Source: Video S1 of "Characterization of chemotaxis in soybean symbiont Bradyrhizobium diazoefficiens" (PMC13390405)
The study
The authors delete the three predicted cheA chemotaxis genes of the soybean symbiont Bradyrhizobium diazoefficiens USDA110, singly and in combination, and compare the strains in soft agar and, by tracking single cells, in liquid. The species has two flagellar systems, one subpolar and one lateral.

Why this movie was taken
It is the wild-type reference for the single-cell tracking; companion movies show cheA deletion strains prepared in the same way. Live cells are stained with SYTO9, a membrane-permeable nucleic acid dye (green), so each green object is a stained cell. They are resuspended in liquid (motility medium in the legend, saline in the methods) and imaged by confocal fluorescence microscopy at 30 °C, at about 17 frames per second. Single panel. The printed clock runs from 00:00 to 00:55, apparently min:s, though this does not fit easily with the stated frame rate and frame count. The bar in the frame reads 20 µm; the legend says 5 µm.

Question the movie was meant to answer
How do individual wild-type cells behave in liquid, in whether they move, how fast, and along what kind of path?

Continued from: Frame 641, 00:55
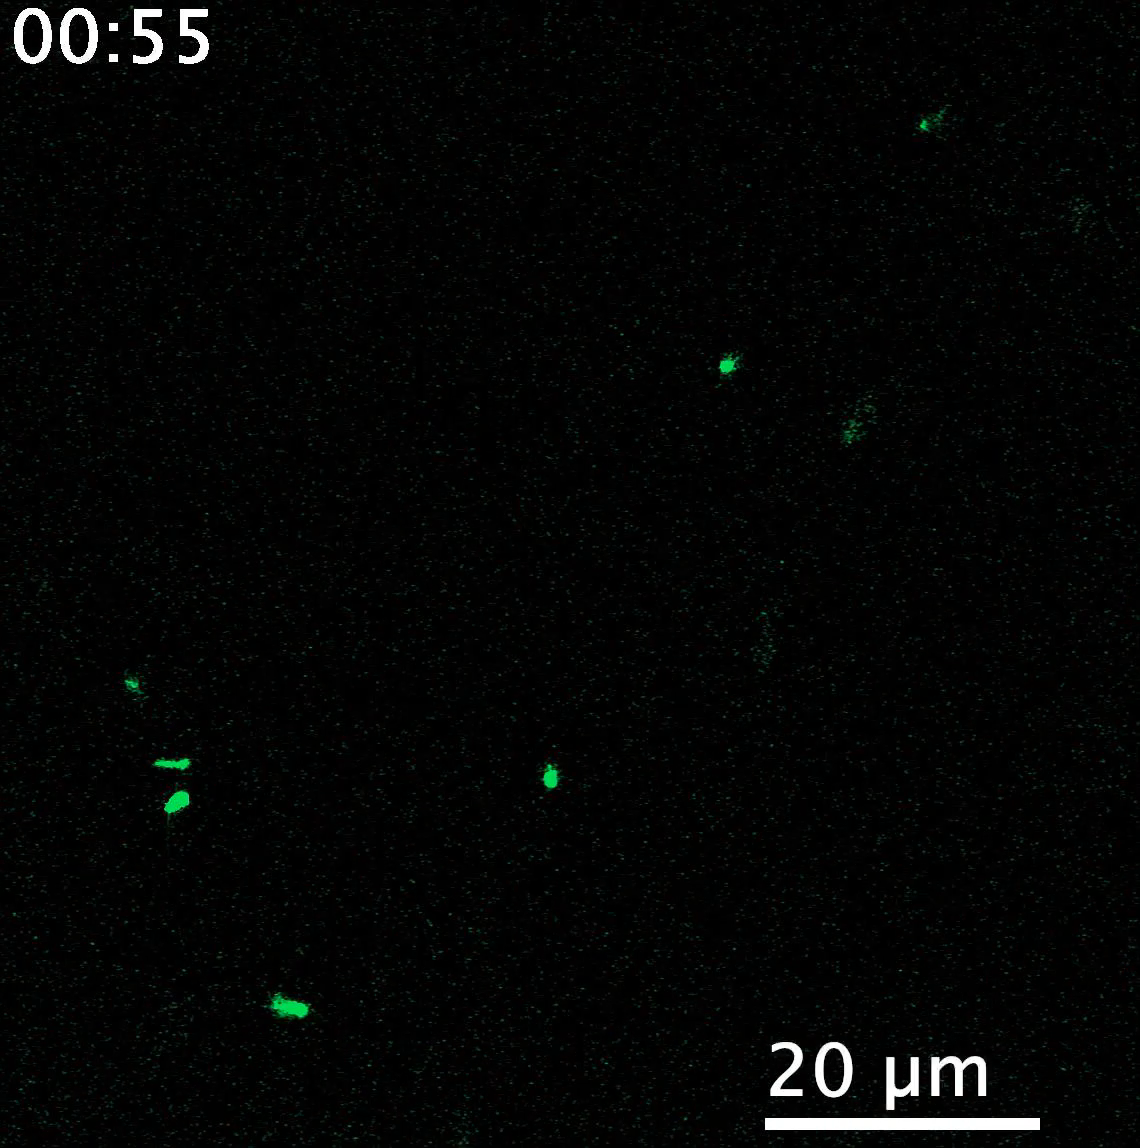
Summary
Wild-type *B. diazoefficiens* swims when its flagella, invisible here, push the cell. CheA signalling is thought to modulate the motors' stops or turns; neither flagella nor signalling is measured. Throughout, the cells showed two behaviours. Slow cells, mostly left of centre, tilted, rotated and changed depth. Between the 00:00 and 00:55 frames the rod below the bright pair wandered about 8 µm, within diffusion, and the pair about 4 µm the other way, so lasting bulk flow is unlikely. Swimmers crossed the optical section in seconds or less, with clear runs of 20–30 µm from the first seconds and again at 00:06 and 00:25. Few crossed between about 00:26 and 00:29; several swam in different directions around 00:35, and the longest run, about 40 µm, ended by 00:37. By 00:41–00:44 mostly slow cells remained. One cell alternated pauses and runs from 00:46 to 00:50, and another turned sharply near 00:53. No trend suggests a changing physiological state; local counts reflect which cells entered focus.

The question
Mostly answered for speed and path. Some cells clearly move actively, while others behave mostly as slow non-swimmers; the swimming fraction cannot be counted because swimmers leave the section. The best-tracked runs have a typical speed of about 18 µm/s by the clock, or 26 µm/s at the stated frame rate, using the 20 µm bar; a few slow swimmers manage only 5–10 µm/s by the clock. Smooth wild-type runs averaged 28.8 µm/s in earlier work [PMC4823718], closer to the stated frame rate with the 20 µm bar. A 5 µm bar would quarter these speeds and make the rods implausibly short. Paths are mostly straight or gently curved. Pauses are likely at 00:33, 00:35–00:37 and 00:46–00:50, a reversal at 00:35 and a sharp turn near 00:53; the turns suggested at 00:20 and 00:29 remain tentative. In the companion Δ*cheA1* and Δ*cheA1*Δ*cheA2* movies the trackable runs have about the same speed, so thrust does not visibly need these genes; sharp turns are too rare in any of these movies to compare their frequency.

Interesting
1. The bright cell and its companion rod stay about 1.6–3.1 µm apart from 00:00 to 00:55 and shift together, whereas neither follows other slow cells. Together they wander less than free neighbours. Polar adhesion or extracellular polysaccharide could join them; separate tethers at one surface would explain the nearness but less easily the joint shifts. Moderate to high confidence in a link, low in its nature. Test with gentle flow, polysaccharide staining and adhesion mutants.

2. Single cells pause and restart: one at 00:46–00:50 with a bend of about 35°, and a slow swimmer that stops for about two seconds at 00:35–00:37. Another reverses at 00:35, and one turns through about 70–90° near 00:53. Motors may stop, slow or reverse, or the two flagellar systems may interact. In liquid this species has been reported to change direction mainly by reversing [PMC4823718]. Moderate confidence in the events, low in the cause, since motion in depth could mislead. Test with three-dimensional tracking of single-flagellum and *cheA* mutants.

3. Slow cells and swimmers coexist. Individuals may differ in flagellar assembly or motor energy, although handling, dye, light or surfaces could immobilise some. High confidence in the mixture, low in the cause. Test with unstained tracking, flagellar labelling and promoter reporters.

